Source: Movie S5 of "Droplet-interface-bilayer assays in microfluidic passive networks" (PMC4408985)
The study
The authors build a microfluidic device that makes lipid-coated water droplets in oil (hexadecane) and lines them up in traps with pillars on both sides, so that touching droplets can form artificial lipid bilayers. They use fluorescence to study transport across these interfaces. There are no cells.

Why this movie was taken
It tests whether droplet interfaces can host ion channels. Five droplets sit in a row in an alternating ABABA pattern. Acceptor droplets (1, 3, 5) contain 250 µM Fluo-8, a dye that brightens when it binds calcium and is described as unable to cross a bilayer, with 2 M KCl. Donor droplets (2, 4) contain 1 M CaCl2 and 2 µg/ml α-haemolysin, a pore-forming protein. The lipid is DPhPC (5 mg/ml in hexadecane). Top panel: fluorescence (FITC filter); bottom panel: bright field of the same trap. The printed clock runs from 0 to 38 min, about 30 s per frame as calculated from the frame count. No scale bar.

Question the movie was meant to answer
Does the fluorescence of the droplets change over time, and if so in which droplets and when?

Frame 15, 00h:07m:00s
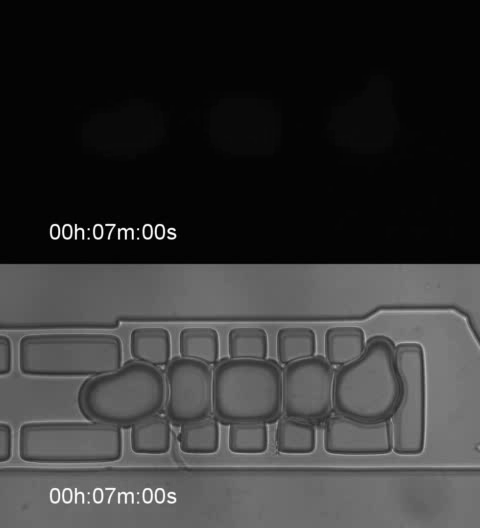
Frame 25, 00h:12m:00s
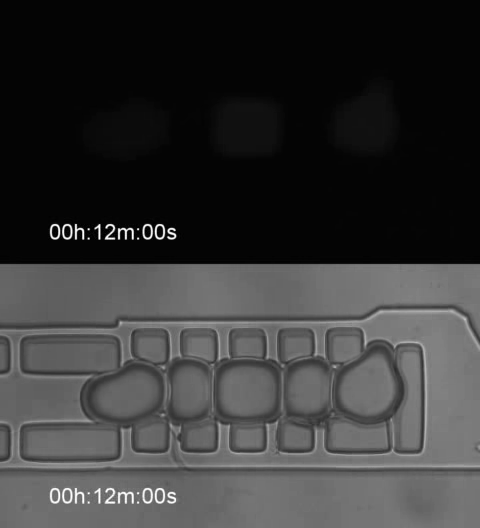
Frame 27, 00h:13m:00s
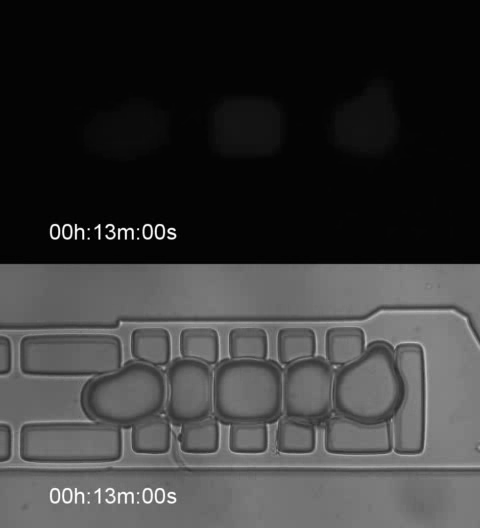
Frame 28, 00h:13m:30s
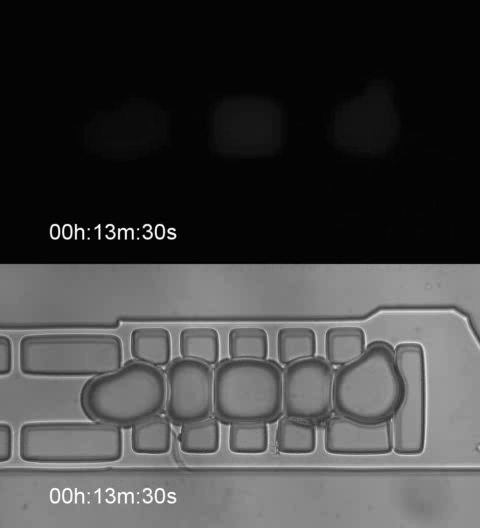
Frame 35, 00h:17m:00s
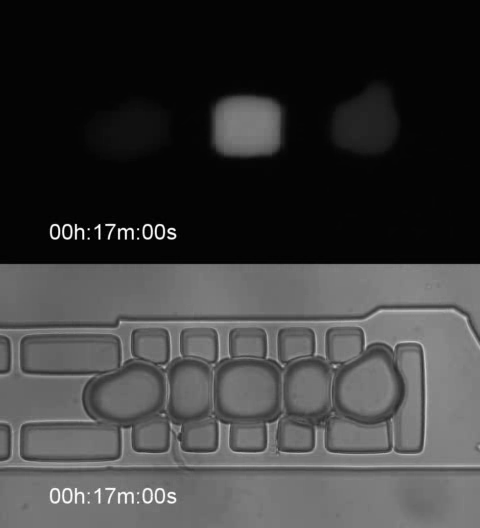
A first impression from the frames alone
Early leader is overtaken: the two dye curves cross, so inflow must have changed over time. Seen in frames: the closed-end acceptor is first to edge above its starting glow (about 7.5 min) and roughly equals the middle one at 12 min. It then gains only modestly until about 18 min, while the middle one climbs to near the display ceiling. Inference: both acceptors hold the same nominal EDTA and Fluo-8, so brightness should be the same rising function of total calcium received per volume. A fixed inflow in each would keep the early leader ahead, whatever EDTA's affinity. The crossing therefore argues for time-varying permeability: late pore insertion or a second contact opening at the middle droplet, or pore closure or a pause at the closed-end droplet. This is stronger evidence for changing permeability than the acceleration of any one curve. The caveat is that the early lead spans only a few display levels.

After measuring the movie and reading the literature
Middle droplet starts level, then overtakes its neighbour
In the one filmed row of water droplets joined by artificial membranes, the middle droplet overtakes an end droplet at about 12 minutes, and the timing suggests that its calcium supply started later or sped up rather than being steady from the beginning.

What cannot be tested comes first: this is one array in one movie, without raw intensities or electrical recording, and no other movie opened contains the assay. Fig. 4, apparently another run, shows the middle droplet already ahead at 5 min. The crossing is thus seen in one of two recordings.

Calcium enters three dye-filled acceptors from two donors carrying a pore-forming protein. The overtaking is real. All acceptors sit at about 5.0 levels until 7 min and step up together at 7.5 min. D5 exceeds D3 in 8 of the next 10 frames, never by more than 1.4 levels; the two tie at 11.5-12 min and D3 pulls away. Synthetic identical droplets, compressed similarly, never gave a positive mean lead this large, but single-frame errors reached 1.87 levels and a cautious error allows zero lead. The early lead is only suggestive. D5 did not stall: it rose about threefold from 12 to 17.5 min.

The reader's inference is too strong as written. Fixed inflows keep the early leader ahead only if they start together with equal hidden buffering, and Fig. S7 is nearly flat at low calcium.

A sturdier test uses the times at which droplets reach equal brightness. From level 20 to 220, t5/t3 climbs from 1.09 to 1.34 and t1/t3 from 1.51 to 1.77, while t1/t5 hardly changes. The implied equal-dose time of D3 and D5, 12.7 min, stays at 10.6-14.4 min under gain and offset errors, whereas constant inflow from a shared start requires zero or earlier. Delaying D3 by about 6 min cuts the misfit from 0.46 to 0.15 min, with D3 then filling at twice D5's rate. This makes closure at D5 unlikely.

Against a pure delay, D3's faint early rise comes up to 1.6 min sooner than predicted. A mid-run step fits those levels, yet free onset times fit best overall, so delay and step are not separated. A hidden buffer difference or calcium head start is mathematically equivalent to a delay.

The paper credits D3's speed to its two bilayers and run-to-run variation to random pore insertion. Related droplet rows show delayed calcium arrival in a serial chain; at much higher toxin, transfer began on contact.

Verdict: the early lead is marginal, the overtaking is real, and constant inflow from a shared start is rejected for this array. The likely cause, ordinary random onset of pores or contacts, is inferred.

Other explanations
1. Extra hidden buffering in D3, or a calcium head start in D5 and D1, with constant inflows (about 20%). Not testable here: algebraically the same as a delay, and EDTA would hide it at equal starting glow (about 5.0 in all three). For: droplets touch during filling (Fig. S6). Against: D5 and D1 sit at opposite ends of the row, so contact order does not naturally give both a head start (inference); D5 would need about 14 min; same nominal solution.
2. Compression or display artefact (about 10% for the overtaking-based timing result; about 40% for the early lead). For: 1-3 level staircases, simultaneous steps at frames 16, 22 and 29, null single-frame errors up to 1.87 in size. Against: no null run gave a positive 10-frame mean this large; timing above level 20 is insensitive to gain and offset.
3. Closure or pause of pores at D5 (about 5%). Against: D5 and D1 stay nearly in proportion while D3 departs from both.
4. Shared fall in inflow or donor depletion. Against: it should also stretch t1/t5, which falls slightly.
5. Late contact settling: interfaces slide over the first 7-8 min in the bright-field kymograph, then settle. Compatible with a delay; not measured further because the tracker failed.

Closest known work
Nearest: PMC4408985 (source, opened in passages): same movie, with the two-bilayer and stochastic-insertion explanations. Left as new: only that, in one run, matched-brightness timing rejects constant inflow from a shared start and singles out the middle droplet.
PMC7736871 (opened): calcium through alpha-haemolysin along rows of droplets; first acceptor brightens within 12-15 min, later ones delayed; mean of 16 networks. Same assay class; differs in being a serial chain with averaged curves; no overtaking described in the passages read.
PMC8717631 (opened): at 200 ug/ml monomer, dye-sugar transfer began immediately on contact, alongside bilayer formation. Speaks against a universal delay, though at 100 times the toxin concentration; no comparison of neighbours.
PMC5041184, PMC7610947, PMC5394532: search openings only, not opened. Seven searches made, titles and abstracts of open papers only.

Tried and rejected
Fixed-box means clipped droplet edges early on; replaced by drift-following masks. First codec simulation gave no output; redone. Interface tracking locked onto wrong edges; dropped. One shared onset for all three misfits (0.35 min rms, pushed to its 7 min region). Sudden second-bilayer opening was fitted but not preferred over free onsets. Single-curve acceleration was not used because Fig. S7 is steeply nonlinear. The two other movies opened show device operation or trapping only.

